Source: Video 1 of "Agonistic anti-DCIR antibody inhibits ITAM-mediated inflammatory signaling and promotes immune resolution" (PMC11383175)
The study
The authors develop antibodies against human DCIR, an inhibitory receptor found on myeloid cells such as neutrophils and monocytes. They made knock-in mice that carry human DCIR (with a tdTomato reporter) and test the antibodies in these mice in models of peritonitis and of colitis caused by dextran sodium sulfate (DSS) in the drinking water.

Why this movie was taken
It is the naive (day 0, before DSS) condition, to be compared with a separate movie of a mouse on day 7 of DSS. The distal colon of a living human-DCIR knock-in mouse is imaged by confocal laser endoscopy (Cellvizio). Green: AF488-labelled anti-human DCIR antibody (clone 1G3), injected intravenously, apparently 3 days before day 0, to mark DCIR-positive cells. Red: AF680 10 kDa dextran, also injected intravenously, marking blood vessels, which run along the crypt walls. Single panel. Scale bar 20 µm. The time between frames is not stated.

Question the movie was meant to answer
Are there antibody-labelled DCIR-positive cells in or around the colonic crypts of a naive mouse, and if so where?

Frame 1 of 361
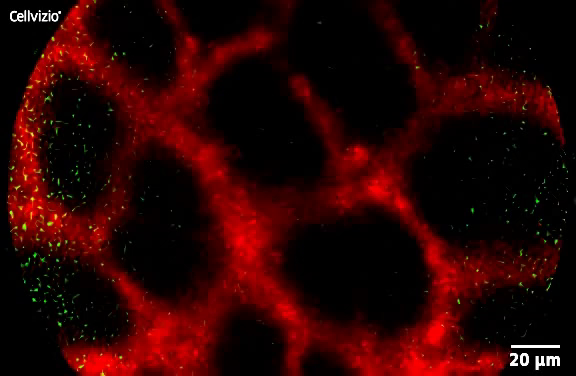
The colonic mucosa here looks orderly and supplied by blood. Dextran fills a continuous honeycomb of vessels in the lamina propria, the pattern known for mouse colon [PMC10272736], and each mesh surrounds a dark, rounded crypt, mostly about 30–60 µm across. The crypt epithelium is unlabelled and no tracer shows in the lumen, so the two cannot be told apart; this fits an intact epithelial barrier but does not test it. The bands between crypts are often wider than a single capillary; they probably combine several blurred vessels with some 10 kDa dextran that has leaked into the surrounding tissue, since gut capillaries are fenestrated.

Normally this network feeds the absorptive epithelium and delivers leukocytes. DCIR, a C-type lectin receptor on myeloid cells, restrains their activation through an inhibitory cytoplasmic motif. The injected antibody should mark cells carrying human DCIR, and the movie asks whether any sit in or around crypts before DSS injures the epithelium and recruits neutrophils and monocytes.

So far I see no convincing DCIR-positive cell. The antibody channel holds only specks of about 1–3 µm, well below the roughly 10 µm of a neutrophil or monocyte. They scatter across vessels and crypts alike and crowd toward the edges of the probe's field, which suggests detector or fibre noise, although internalised antibody or cell fragments remain possible. Later frames can test whether any speck persists or moves with blood.

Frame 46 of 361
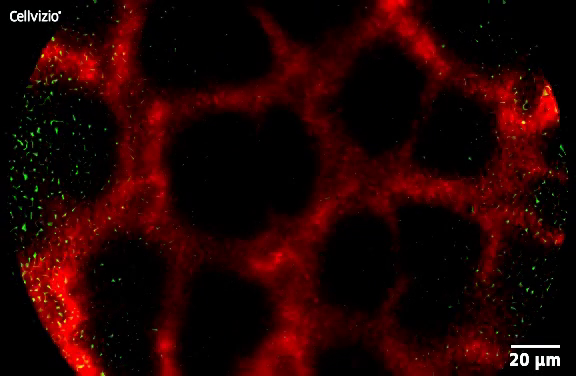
The mucosa's organisation stays the same while the tissue slides under the probe, quickly at first and then more slowly. The crypts that come into view are ringed by the same perfused network, so the intact vascular and epithelial pattern extends beyond the first site. This shift is probably probe movement, peristalsis or breathing, not cell migration, because neighbouring crypts travel together.

Two closely paired crypts start out separated by a thin, dextran-filled partition, which fades until they share one figure-eight outline. A single capillary leaving the focal plane explains this best, since fusing crypts would need far longer. The pair could be a dividing crypt, but one optical plane cannot show that.

The drift also tests the antibody specks. A crypt speckled near the field edge loses most of its specks as it moves toward the centre, while newly arrived tissue at the edge acquires them. They therefore look like edge-weighted noise, making labelled cell fragments less likely. No cell-sized DCIR-positive body appears.

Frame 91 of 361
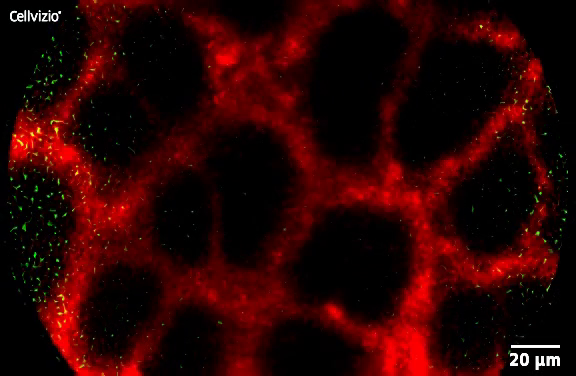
The naive mucosa still shows no sign of myeloid cells gathering. More than 120 µm of tissue slides under the probe, fastest at first, and each new crypt has a dark interior with no detectable dextran and a vessel-lined rim, although lumen and epithelium cannot be told apart, so the barrier itself is not tested. Neighbouring crypts keep their arrangement as they move, again pointing to bulk motion.

Two crypt pairs remain separated by a septum only about 3–7 µm wide as they cross the field, narrow enough for one capillary in a sliver of lamina propria. The earlier figure-eight pair instead loses its notch and smooths into a single oval before leaving. In mouse distal colon the capillary rings near the surface often enclose two crypts, occasionally more [PMC10272736], so a small shift in focal depth to such a ring probably explains this; a branched crypt remains possible, and no fission is seen.

At least some antibody specks stay fixed relative to the probe while crypts pass beneath, which strongly favours fibre noise over labelled cells. No cell-sized DCIR-positive body appears.

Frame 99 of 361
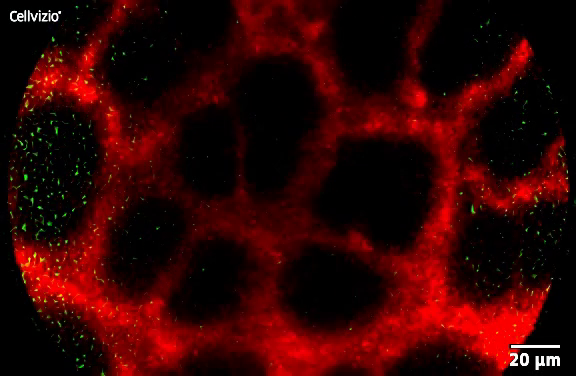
The naive mucosa keeps its crypt and vessel pattern as the tissue slides on under the probe, and no myeloid cell becomes visible. Neighbouring crypts shift together and stay dark inside, while one crypt ringed by perfused vessel comes fully into view at the edge. The paired crypts keep their thin, dextran-filled septum throughout, so those two remain separate in this plane.

In the lamina propria above that pair, a blurred patch briefly sharpens into a zigzag strand and then blurs again. This is probably a winding capillary crossing the focal plane, although motion during scanning could also distort it. It supports the idea that the wide bands hide several small vessels.

One antibody speck gives a clear test: it flickers in brightness at the same probe position while first a crypt, then lamina propria, pass beneath it. By the end it lies beside a crypt, where it could be mistaken for a DCIR-positive cell, but it does not travel with the tissue, so it is almost certainly fibre noise.

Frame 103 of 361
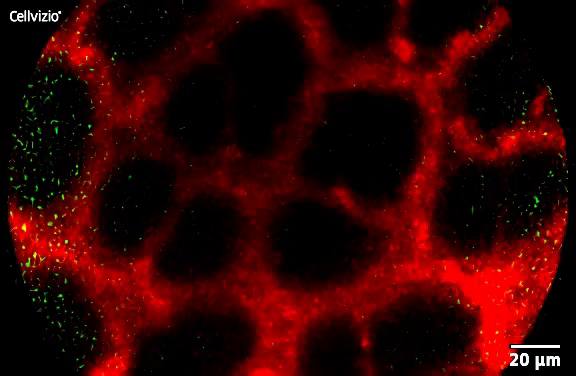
The naive mucosa stays perfused and its crypts stay dark as another 20 µm or so of tissue slides past at a fairly steady pace, with crypts and vessels keeping their arrangement. A further pair of crypts enters, divided by a thin, dextran-filled septum with a brighter spot along it, probably the best-focused stretch of a capillary running lengthwise between the crypts. Meanwhile the septum of the earlier pair dims almost to nothing. Vessels nearby stay bright, so this capillary has more likely slipped out of the focal plane than lost its blood supply, and a faded septum alone cannot show that crypts join.

Dextran fills a broad, bright junction where several crypts meet, possibly a collecting venule or converging capillaries; local leakage would look similar.

The flickering antibody speck holds its probe position and now overlies the interior of the crypt it had bordered. A cell would have travelled with the tissue, so fibre noise is again the best explanation. No cell-sized DCIR-positive body appears.

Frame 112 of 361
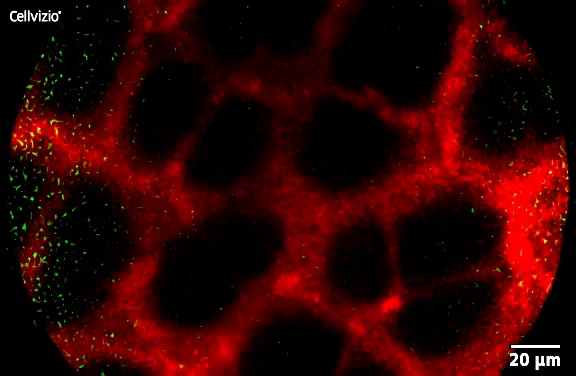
A cluster of three tightly packed crypts comes into view in the naive mucosa, kept apart by dextran-filled septa only a few micrometres wide that meet at a bright node. The newly seen septum suggests that single capillaries run between these crypts and join there, since the earlier septum can now be followed as a thin line reaching the same node. The close packing could follow past crypt division, but no division is seen.

The bright junction moves with the tissue and proves to be a band roughly 20 µm wide along the cluster's flank. That shape modestly favours a collecting venule, though pooled leakage remains possible. Crypt interiors stay dark.

One antibody speck holds its probe position while a crypt, perfused lamina propria and then another crypt pass beneath it, as fibre noise would. Specks over the bright band can mimic labelled cells in vessels, but none is cell-sized.

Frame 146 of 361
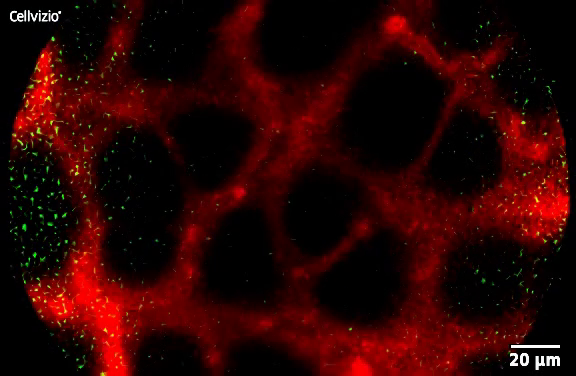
The naive mucosa remains perfused and without a recognisable DCIR-positive cell as roughly 100 µm of tissue slides steadily past, with neighbouring crypts moving together and staying dark inside. Capillaries now read more clearly as a branching network: the thin septum of an entering crypt pair sharpens until it joins a brighter strand running along the crypt margin. Another pair shows a similar dextran-filled septum, so separate crypts here probably often share a single capillary between them.

In the three-crypt cluster, one septum fades until two crypts share an outline, while the adjoining septum brightens. This argues for a shift or tilt in focal depth rather than lost blood flow or crypt fusion.

Further broad, bright dextran bands enter near the field edge. They move with the tissue, but edge gain may exaggerate them, which weakens my venule interpretation. One antibody speck briefly appears to sit on a crypt wall, yet it holds its probe position as tissue passes, so it is almost certainly fibre noise.

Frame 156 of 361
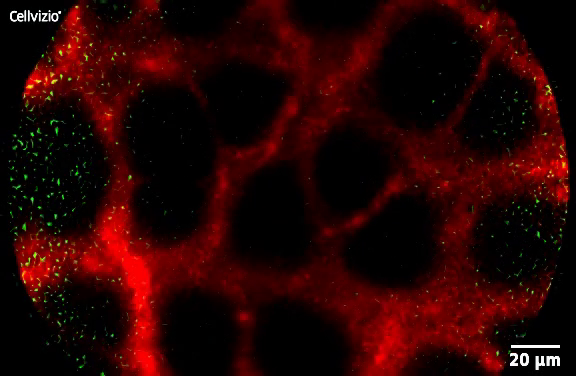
The lamina propria now reveals one of its larger vessels: dextran fills a continuous, sharply bounded tube about 10 µm wide running between crypts. A smaller bright profile beside it travels with it and only dims toward the end, so it may be a side branch lying near the limit of focus. The tube stays bright while shifting inward, which argues against edge gain or pooled leakage and restores some weight to a small collecting venule, although flow direction and wall cells cannot be seen.

Among the central crypts, a dextran spot sits on a strand following the crypt margin throughout and merely dims in the last frame; it is probably the best-focused bend of a winding capillary. The septate pair beside it keeps its beaded, dextran-filled septum, so that capillary stays in focus. Crypts stay dark and keep their arrangement through about 20 µm of further sliding.

Two crypts gain antibody specks as they approach the field edge, again matching edge-weighted noise. No cell-sized DCIR-positive body appears, even along the large vessel where leukocytes might attach.

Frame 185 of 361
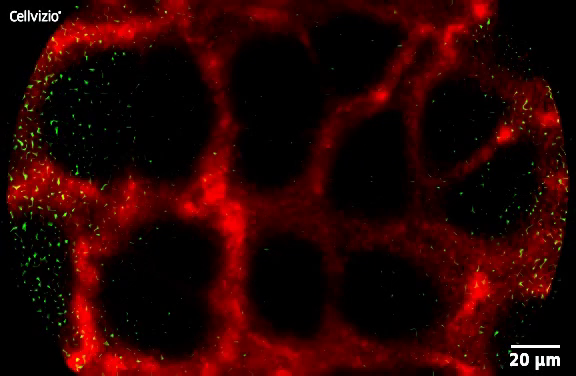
The capillary network in the naive mucosa now resolves further. Between the central crypts, a broad, blurred dextran band sharpens into two neighbouring strands that converge along the crypt margins, directly supporting the idea that wide bands hide several vessels. Beside the large vessel, the small profile keeps travelling with it and becomes a short strand touching its wall. It is therefore probably a tributary, which fits a collecting venule, although flow direction remains unseen. The vessel's lower stretch blurs by the end, probably through a change of depth.

The tissue slides a little over 40 µm, almost pausing early and then speeding up, as expected from probe handling or gut movement. A crypt once cut off by the field edge now lies fully in view, dark and ringed by perfused vessels. It loses most of its antibody specks on the way in, while the septate pair gains them moving outward, again matching edge noise. No cell-sized DCIR-positive body appears.

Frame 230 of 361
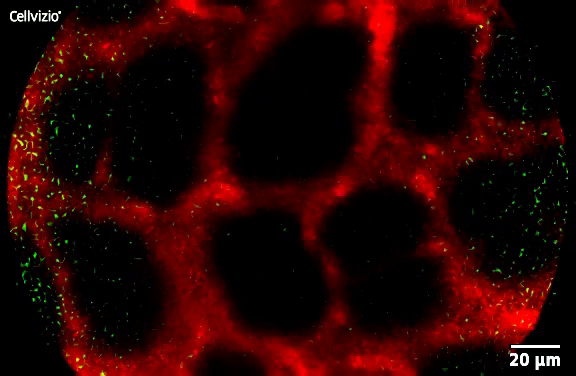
The naive mucosa keeps its perfused, dextran-ringed crypts as roughly 95 µm of tissue slides past, fastest early and less than half as fast by the end. The bright vessel between crypts travels with its neighbours and changes from two adjoining swellings to a straighter tube, probably as different stretches of a tortuous vessel come into focus.

One crypt outline beside it starts two-lobed, with a faint septum across it, then loses the septum and lengthens from about 56 to 73 µm, mostly in the first half. Cells could not grow it this quickly, so a change of depth or probe pressure is likelier. Nearby, a newly arrived outline also has two lobes: a faint septum crosses it, then fades mostly to a short dextran-filled spur. In mouse distal colon, one capillary ring often encloses two crypts [PMC10272736], so both outlines could be crypt pairs whose dividing capillary is leaving focus; branched crypts cannot be excluded.

A crypt densely speckled at the field edge loses most of its antibody specks as it moves inward, again matching edge noise. No cell-sized DCIR-positive body appears in crypts or lamina propria.

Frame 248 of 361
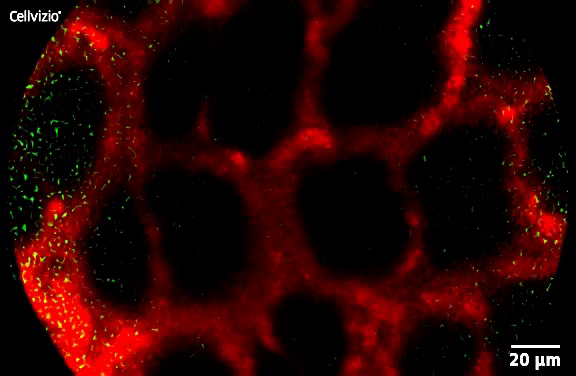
The naive mucosa stays perfused with dark crypts as the tissue, sliding slowly before, gathers speed over about 40 µm. The two-lobed crypt outline loses its spur and notch and smooths into one rounded outline, like the earlier figure-eight. A capillary leaving focus within a ring shared by two crypts would do this, as would a branched crypt, so the smoothing does not decide between them. Another pair changes in the same way: its faint septum shrinks to a short dextran-filled spur, so its capillary has probably left the plane.

The bright vessel sharpens into a narrower winding strand along the crypt margin, supporting a tortuous vessel. A broad, very bright dextran area enters at the opposite edge, with a rounded profile about 6 µm across at its margin, possibly a capillary bend. Pooled leakage or edge gain could contribute.

A crypt first cut off by the edge moves fully into view and loses many of its antibody specks, again matching edge noise. Specks crowd the bright area too, but no cell-sized DCIR-positive body appears.

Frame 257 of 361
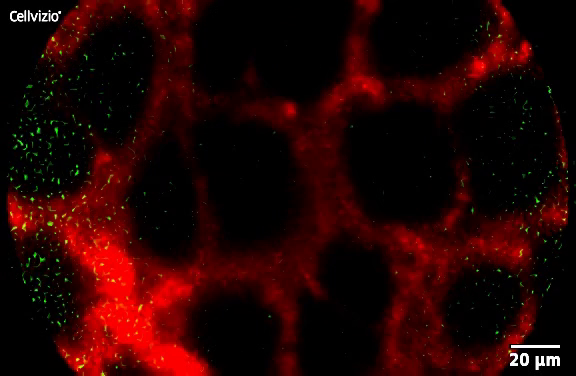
The naive lamina propria reveals another large vessel: the bright dextran area at the field edge becomes a continuous band about 15–20 µm wide running between crypts, with a shorter bright arm meeting it from the side. The band stays bright as about 30 µm of tissue slides past and a dark crypt appears on its far side, so edge gain alone cannot explain it. A small collecting venule with a tributary is likely, although flow is unseen and leaked dextran could broaden it.

The rounded profile at the area's margin separates from the band. It shrinks and dims to a point where crypts meet, with a faint strand leading from it between two of them, so it is probably a capillary leaving focus.

Many antibody specks beside and over the band hold their probe positions while the vessel moves beneath, ruling against leukocytes carried in it or attached to its wall. No cell-sized DCIR-positive body appears.

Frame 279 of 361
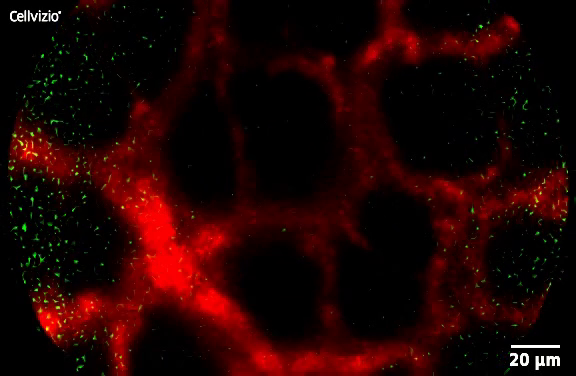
The larger lamina propria vessel can now be followed much further: its dextran-filled lumen runs past the side arm and continues as a dimmer band curving beneath two neighbouring crypts. The tissue barely drifts at first, then slides roughly 20 µm late in the interval, with crypts and vessels moving together. As the vessel moves inward, it stays bright while the glow beside its junction shrinks and its outline narrows to about 10–17 µm. This weakens leakage as the cause of its width and favours a collecting venule, though the fainter arm may be leaving focus and flow is still unseen.

Separate bright spots beside an upper crypt join into one tube, probably a winding capillary of which a longer stretch comes into focus; it runs out of the probe's field, so its true end is not seen. The notched crypt keeps its spur, so it still could be one branched crypt or two.

The vessel sheds most of its overlying antibody specks as it moves in, while specks in the edge crypt hold their probe positions, so neither marks attached leukocytes. No cell-sized DCIR-positive body appears.

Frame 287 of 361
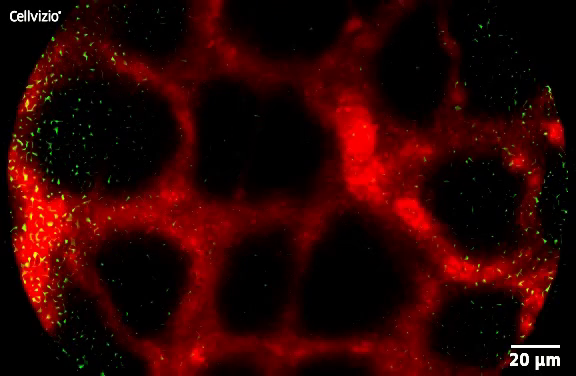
The naive mucosa keeps its perfused, dark-crypt pattern while sliding about 90 µm, much faster than before, with crypts and vessels moving together. The large vessel stays bright right across the centre of the field, so its high dextran signal comes from the vessel itself, not edge gain. It now resolves into a segment about 13 µm wide, a pinched point, and a narrower stretch continuing along the crypt margin; this could be a bend or junction of a tortuous collecting venule, while the side arm dims, probably leaving focus.

By contrast, a dextran patch that was bright at the edge fades to an ordinary interstitial band as it moves inward. The still brighter area now entering there may therefore be partly exaggerated, and should not yet be called a vessel.

A crypt heavily speckled at the edge loses its antibody specks on reaching the centre and shows a barely visible septum with notches, suggesting two adjoining crypts or one branching crypt. The earlier notched crypt leaves unresolved. No cell-sized DCIR-positive body appears.

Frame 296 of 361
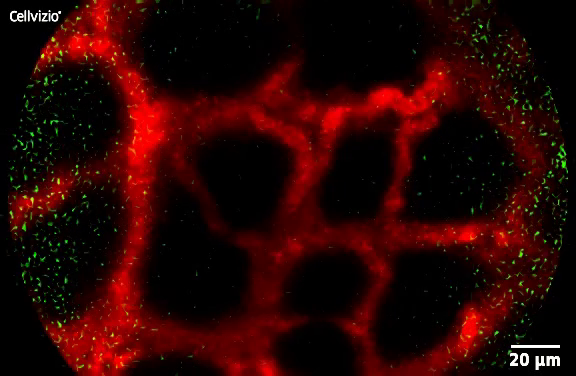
The naive mucosa reveals another larger vessel: the bright area I would not yet call one becomes a continuous, dextran-filled tube about 10 µm wide, with a swollen junction and a side arm passing between two newly arrived crypts. It stays bright while the tissue slides roughly 55–60 µm, so edge gain cannot explain it.

The earlier large vessel breaks into looped pieces and dims, while a sinuous tube sharpens between neighbouring crypts and a septal capillary comes to meet it. The focal plane has probably shifted, revealing a convoluted network. That makes a simple collecting venule less certain, and scan motion may exaggerate the loops.

The same shift reduces the septum between two clearly separate crypts to a spur, and the notched crypt beside them smooths out. A focal shift alone can therefore make separate crypts look joined, so smoothing is no evidence for branched crypts.

The new vessel sheds most antibody specks as it moves inward, whereas crypts arriving at the edge are densely speckled, again matching edge noise. No cell-sized DCIR-positive body appears.

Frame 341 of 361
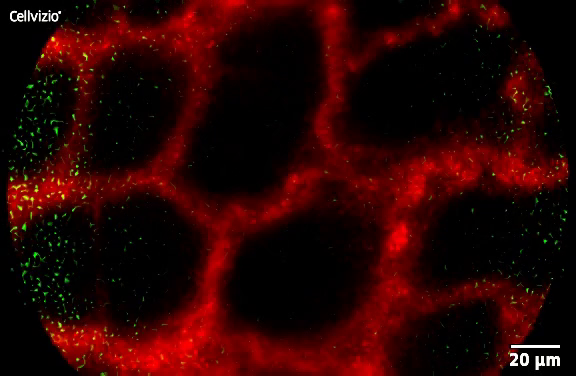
The naive mucosa keeps its perfused, dark-crypt pattern across probably more than 200 µm of sliding, fast at first and then slower, with crypts and vessels moving together. The sampled myeloid compartment therefore remains without a recognisable DCIR-positive cell over much new tissue.

Midway through the fast phase, antibody specks crowd densely along one side, where the dextran also dims, then thin out again. Arriving leukocytes would show as cell-sized bodies; transient loss of probe contact is likelier, so the noise varies with contact as well as with distance from the centre.

Between crypts, one broad dextran band resolves into two roughly parallel strands, then becomes a beaded band, again fitting several winding vessels sharing the lamina propria. A newly entered bright vessel, about 10 µm wide, stays connected to its neighbours while moving inward, so it is not an edge effect. One two-lobed crypt loses its faint septum and notch, but changing focus explains this without crypt fusion.

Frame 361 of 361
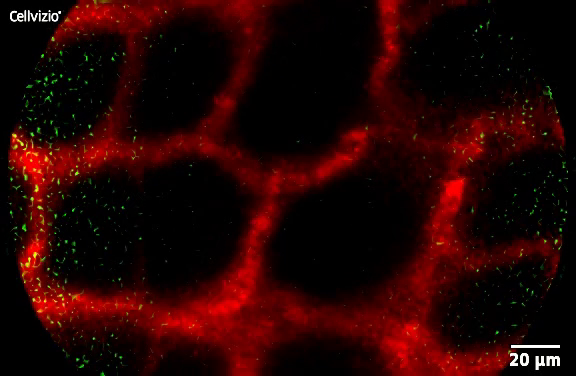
The naive mucosa ends the movie as it began, perfused, with dark, dextran-free crypts, as a further 25–30 µm of tissue slides past, fastest at first. A partly cut-off crypt comes into view and proves to be enclosed on its outer side by a dextran-filled vessel. The faint septum between it and its neighbour shrinks to short spurs while the surrounding vessels stay bright, so a capillary leaving focus again explains this better than crypt fusion. Between two central crypts, a strand sharpens into a tube about 6–8 µm wide with a blunt end, probably where a winding capillary leaves the plane.

The newly enclosed crypt loses many antibody specks as it moves inward, and those over its outer vessel are too small for leukocytes. No cell-sized DCIR-positive body is recognisable in or around the sampled crypts. That fits few labelled myeloid cells before DSS, but dim or deeper cells, or antibody lost since injection, cannot be excluded.

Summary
The naive colonic mucosa is a stable, perfused tissue: capillaries in the lamina propria supply crypt epithelium, and leukocytes normally leave the blood through nearby venules. From frame 1 to 361, dextran outlines a honeycomb of vessels around dark crypts, with no detectable tracer in their interiors. Part of the diffuse glow between crypts is probably out-of-focus vessel or leaked tracer.

What changes is mainly which tissue lies under the probe. Crypts and vessels travel together, almost still at times (around frames 160–166 and 259–274) and fast at others (279–287 and early in 296–341), consistent with gut or probe movement. Shifting focus makes septa between crypts appear and fade, and resolves wide bands into winding capillaries (by frame 185). Larger vessels about 10–20 µm wide appear at frames 156, 257–279 and 296, possibly collecting venules. Neither myeloid cell accumulation nor epithelial loss is visible. Frame interval is not stated, so no rates can be given.

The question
The movie answers it for the tissue sampled: I see no recognisable DCIR-positive cell in or around the crypts. The antibody channel holds only 1–3 µm specks, too small for whole neutrophils or monocytes. Their pattern stays with the probe from the first frame to the last and does not follow the tissue at all, and it thickens where one side briefly loses signal (297–307), so it is essentially probe noise. Frames 103, 185, 279 and 361 show different tissue with the same edge-weighted pattern.

The companion day-7 DSS movie, made with the same antibody, shows bright labelled bodies, many roughly 10–30 µm across and so probably including groups of cells, which shows that such labelling can be detected. The comparison is not fully matched, because that mouse received the antibody twice. The result fits few labelled cells before DSS but does not prove absence: dim, deeper or edge-hidden cells could be missed, and antibody may have been lost since injection.

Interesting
First, larger, brighter vessels run between some crypts (frames 156, 279, 296). They may be collecting venules, where leukocytes could later exit. I am confident they are vessels, but only moderately that they are venules. Fast imaging of labelled red cells would show flow direction, and ACKR1 staining, which in mice is confined to postcapillary and small collecting venules [PMC5438556], would help identify them.

Second, some crypts sit in pairs or a cluster of three with septa only a few micrometres wide (frames 91, 112, 185), and several two-lobed outlines smooth into one (by 91, 230 and 248). In mouse distal colon, capillary rings often surround two crypts, occasionally more [PMC10272736], so small focal shifts between the ring and the capillary dividing it probably explain most of this. Past crypt fission is possible but of low confidence. Three-dimensional imaging of cleared tissue with clonal lineage tracing would test it.

Third, diffuse dextran fills the lamina propria yet is undetected inside crypts. This could mean tracer leaks from capillaries while the epithelium retains it, but confidence is low: blur looks like leakage, lumen and epithelium are not resolved, and the labelled bodies in the DSS movie also contain almost no dextran, so darkness alone does not report an intact barrier. Comparing 10 and 70 kDa dextrans with depth-resolved imaging, and measuring tracer in the lumen, would separate these, including after DSS.

